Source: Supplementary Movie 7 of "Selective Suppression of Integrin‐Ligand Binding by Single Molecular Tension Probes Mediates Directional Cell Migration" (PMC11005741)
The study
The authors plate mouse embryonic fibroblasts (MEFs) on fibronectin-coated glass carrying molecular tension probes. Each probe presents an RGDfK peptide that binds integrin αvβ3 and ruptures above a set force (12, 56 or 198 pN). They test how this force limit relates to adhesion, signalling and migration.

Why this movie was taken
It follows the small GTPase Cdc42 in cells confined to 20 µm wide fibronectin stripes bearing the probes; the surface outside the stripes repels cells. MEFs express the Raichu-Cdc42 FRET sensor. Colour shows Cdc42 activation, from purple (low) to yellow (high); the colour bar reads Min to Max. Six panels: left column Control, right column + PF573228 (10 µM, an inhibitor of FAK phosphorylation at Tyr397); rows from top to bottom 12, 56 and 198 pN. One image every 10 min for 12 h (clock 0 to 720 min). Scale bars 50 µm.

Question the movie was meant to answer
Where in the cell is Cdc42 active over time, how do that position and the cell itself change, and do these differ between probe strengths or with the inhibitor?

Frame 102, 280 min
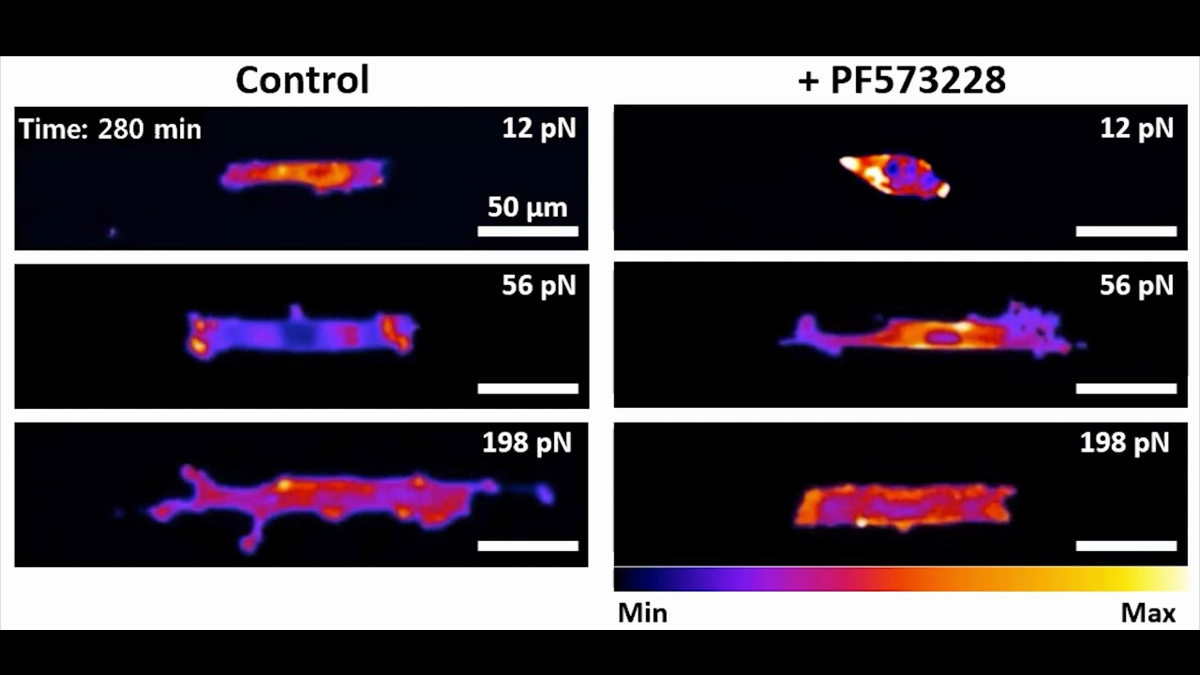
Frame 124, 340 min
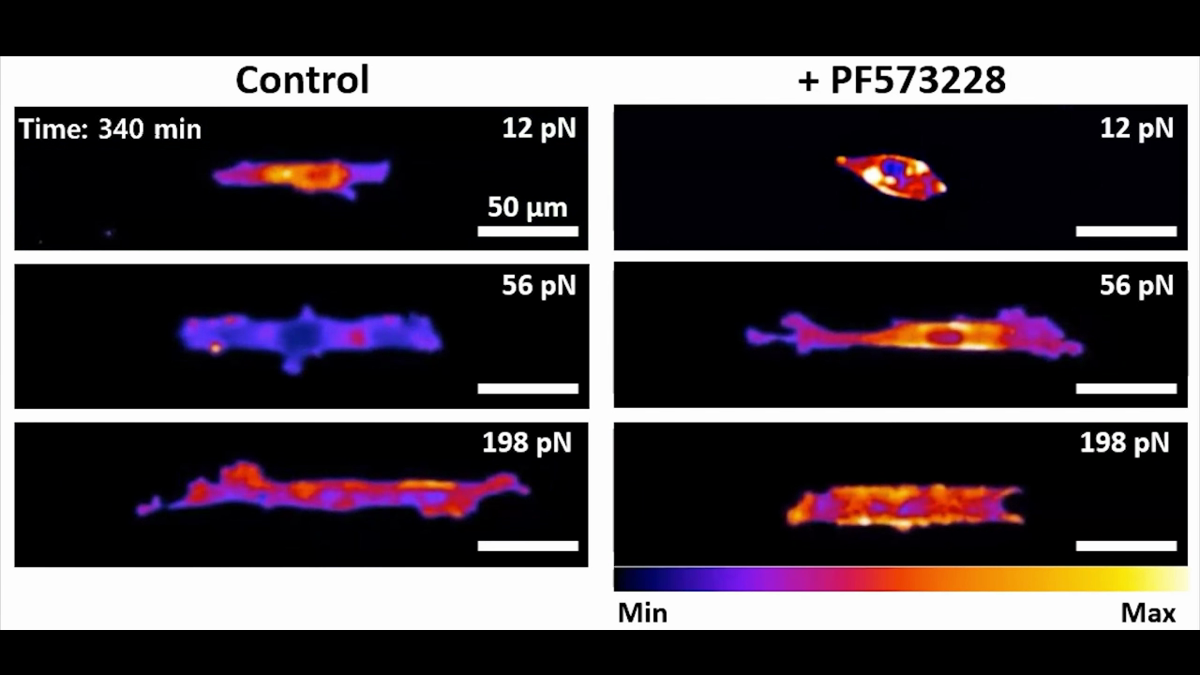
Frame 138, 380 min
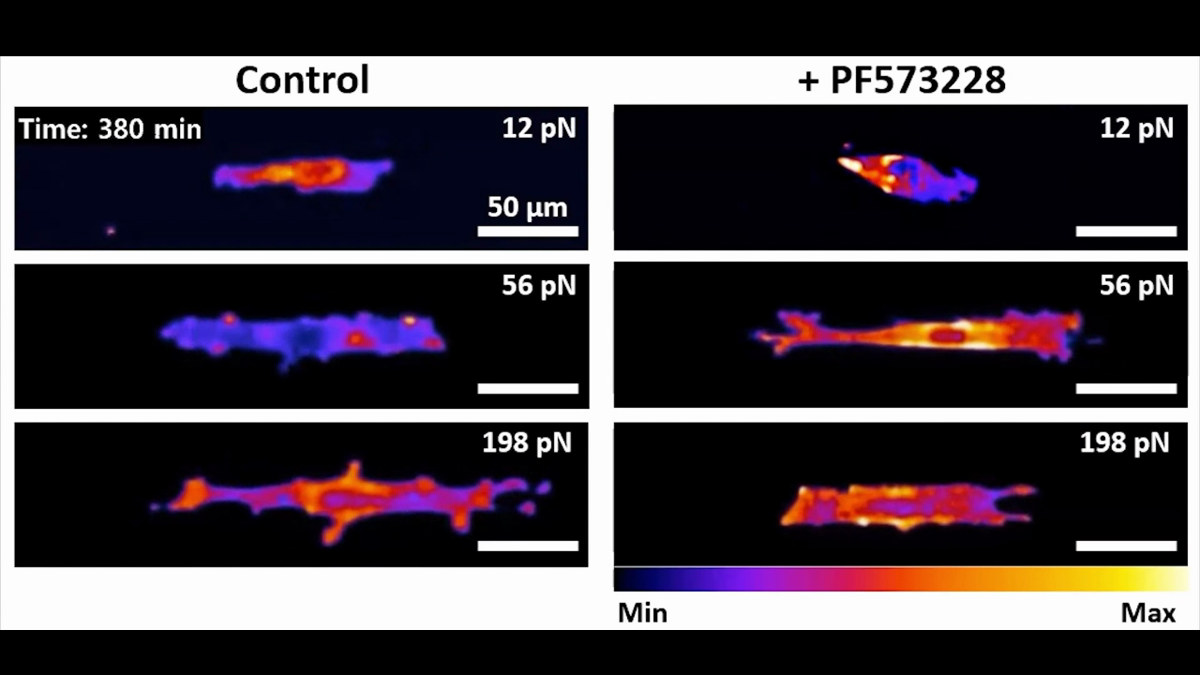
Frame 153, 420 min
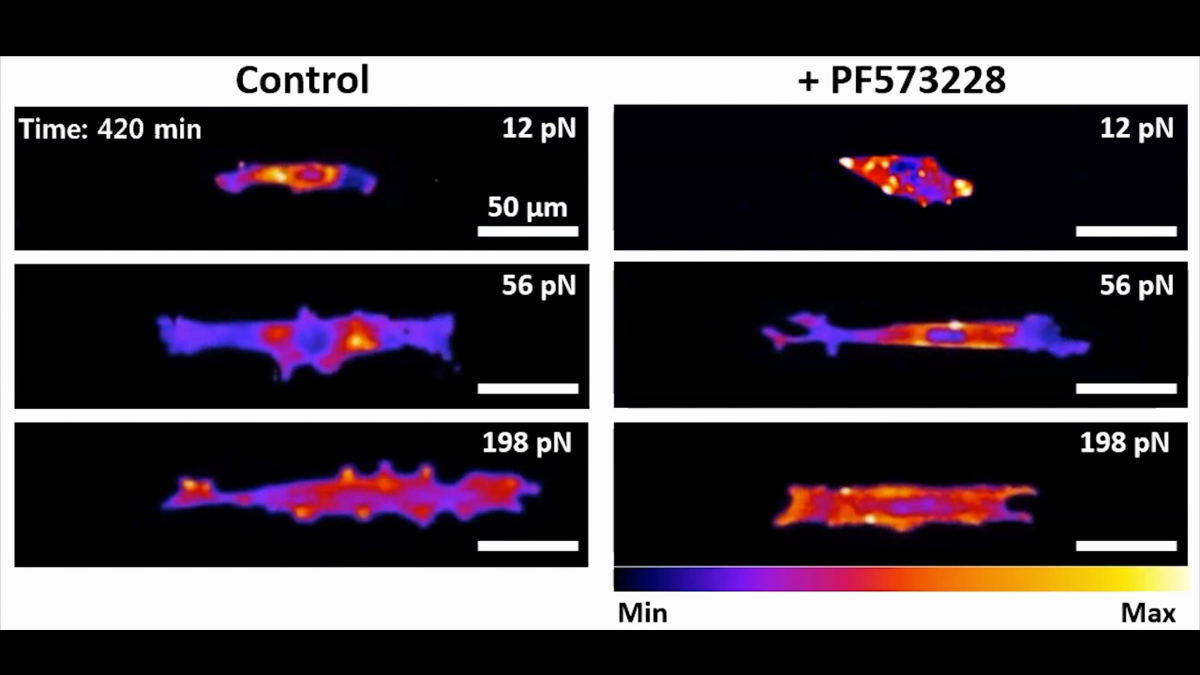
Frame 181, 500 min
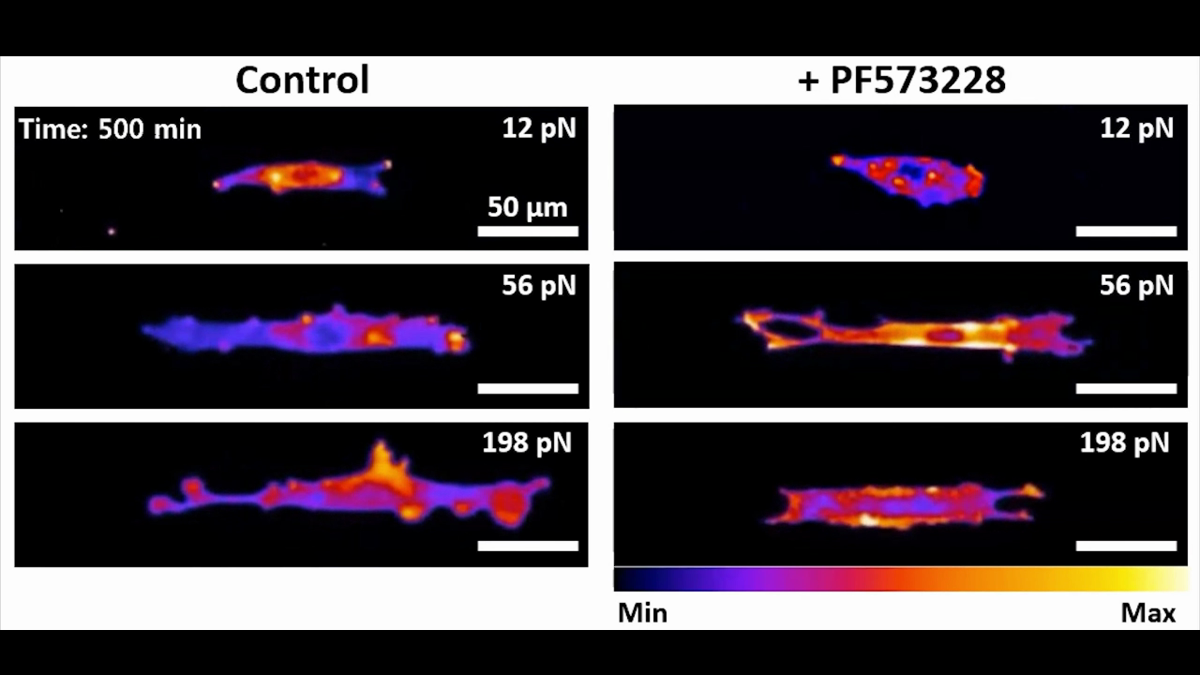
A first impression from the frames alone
A biased juxtanuclear Cdc42 pool appears before the nucleus starts to move and predicts its direction. Frames: by 280-340 min faint active bands lie on both sides of the nucleus, and the band on the future front side is stronger. At this stage the tips are still swapping activity and the nucleus is nearly still. The stronger band condenses to a compact, roughly triangular spot by 380-420 min. The nucleus then moves about 25 µm toward it by 720 min, while tip flashes at either end fail to reverse the movement. Known: active Cdc42 occurs on Golgi membranes, and Cdc42 helps orient the nucleus-centrosome axis. Inference: an internal pool, rather than a tip, may store the direction choice on a stripe. A thick perinuclear region or imperfect ratio correction could mimic a pool, but would less easily explain a one-sided bias that appears about 1.5-2 h before movement.

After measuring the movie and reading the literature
Cdc42 spot ahead of nucleus, not proven predictor
In one cell stretched along a sticky stripe, a bright Cdc42-sensor patch sits on the side of the nucleus toward which the nucleus later drifts, but patch and drift begin at nearly the same time, so this one cell cannot show that the patch sets the direction.

The decisive tests cannot be run here: there is no Golgi or centrosome marker, no raw channel, no non-binding sensor, and only one control cell at 56 pN. What follows is one cell.

Two fronts compete when a fibroblast spreads on a narrow stripe. The reader proposed that a pool of active Cdc42 beside the nucleus, not the tips, stores the choice. The one-sided pool is real in the picture: the band right of the nucleus exceeds the left in 25 of 25 images from 240 min. The nucleus then shifts about 28 µm right by 720 min, and later left-tip flashes do not reverse it.

Three parts weaken. The 'condensation' near 400 min is largely a brightness step: nucleus and both bands rise 1.7-1.9 fold together, the right/left ratio does not rise, and the band was already narrow at 280 min. The 1.5-2 h lead depends on the criterion: the bias steps up at 280 min, while the drift hinge is 310 min with an interval of 270-340. First sign of bias (200-240 min) or a threshold for movement would give a longer lead. And the cell does not simply travel toward the spot: both ends extend, mid-cell stays near 140-146 µm, and the nucleus moves inside a stretching cell.

Three neighbours could be scored. The FAK-inhibited 12 pN cell is against: left is brighter in 11 of 11 images at 200-400 min while its nucleus moves right, and the bias becomes right only from 580 min. The inhibited 56 pN cell has the same sign, bias from 480 min and drift from 600, but the drift interval spans 330-670. The control 12 pN cell barely moves; its slight drift is toward the brighter side. No other movie opened carries this sensor.

The likely biology is a Golgi or endomembrane zone aligning with the movement axis; that identity is inferred. Thickness or sensor abundance is a serious rival, since signal follows cell width (Spearman up to 0.88), although asymmetry persists at 400-440 min when flank widths are equal.

The paper marks the spot in Fig. 5H and plots the averaged maximum in Fig. 5J,K as front-end Cdc42, without timing it against the nucleus. The nearest paper opened found that the early nucleus-Golgi axis does not predict direction; axis and motion align together about 2 h before escape. A Golgi Cdc42 pool feeding the leading edge is already described. What remains is a suggestive single case.

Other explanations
1. Thickness, sensor abundance or imperfect ratio (about 30%). For: outside the nucleus, column-mean signal correlates with local cell width (Spearman 0.34-0.88 in sampled images from 280 min) and pixel signal with distance from the edge (0.15-0.66). The right flank is slightly wider at 280-360 min (16.3-16.5 vs 13.9-15.3 µm). Methods excite the acceptor separately at 488 nm and divide acceptor by donor, so direct acceptor signal may contribute (inference). Against: at 400-440 min flank widths are nearly equal (21-24 µm) yet R/L is 1.64-1.77; the FAK-sensor movie shows dim centres and bright edges (different sensor and display).
2. An internal pool stores the direction before movement (about 10%). For: right > left sign from 200-240 min; tip flashes do not reverse the drift; the +PF 56 pN cell shows sustained right bias from 480 min and drift onset at 600 min, but with an interval of 330-670 min. Against: n = 1 control; overlapping onset; in the +PF 12 pN cell left is brighter in 11 of 11 images at 200-400 min while the nucleus goes right (+19 µm from 200 to 720 min; onset 170 min, 120-210) and right bias is sustained only from 580 min, about 400 min after the drift. That cell is drug-treated, so it limits generality rather than refuting the control case.
3. Earlier geometry gives the same sign: the nucleus sat 6.4 µm left of mid-cell at 100 min and 5.5 µm left at 340 min, and the right tip was brightest at 40-120 min. It cannot explain the final 25.6 µm overshoot.
4. A display step at about 400 min: supported for the brightening, not for the within-image bias.

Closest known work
Nearest, opened: PMC8963884. RPE1 cells released from round patterns (36 cells): initial nucleus-Golgi axis does not predict escape direction; axis and motion begin to align about 2 h before escape, together; local optogenetic Cdc42 activation reorients the axis in about 3 h. Same question and timescale; differs in cell type, geometry, and no Cdc42 activity readout at the Golgi. It also cites Pouthas 2008: on adhesive lines the Golgi tends to lie behind the nucleus.
PMC6646525 (opened, review): Golgi pool of Cdc42, controlled through GM130/RasGRF, supplies the leading edge, and has a role in Golgi positioning. Same pool; no lead over nuclear motion in the passages read.
PMC4010534 (opened, passages): Cdc42 sensor in MEFs with leading-edge activity; earlier single-chain probes did not interact properly with GDI.
PMC4449154 (Baschieri 2014): tried, not in the open collection. PMC6373915 and PMC4669460: abstracts only.
Left as new: one stripe-confined fibroblast in which a Cdc42-sensor spot sits ahead of the nucleus for hours; not a lead or a mechanism.

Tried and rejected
First masks caught panel borders and labels in early images; redone. One multi-cell tracker crashed. Its successor lost the control 12 pN nucleus; remeasured as the minimum between bands: left > right in 22 of 25 images from 240 min, net drift about -7 µm toward the brighter left with about ±5 µm jitter and static cell ends. My idea that this cell is a counterexample was dropped; it weakly agrees in sign. In the +PF 56 pN cell, left > right in 5 of 11 images at 200-400 min (no bias), then sustained right bias from 480 min, nucleus +10.6 µm: same sign, onset unresolved. Both 198 pN cells left out because nuclei were not reliably separable. Absolute brightness rejected because of level jumps. Single-step onset of bias depends on the window: sign changes at 200 or 240 min, step at 280.

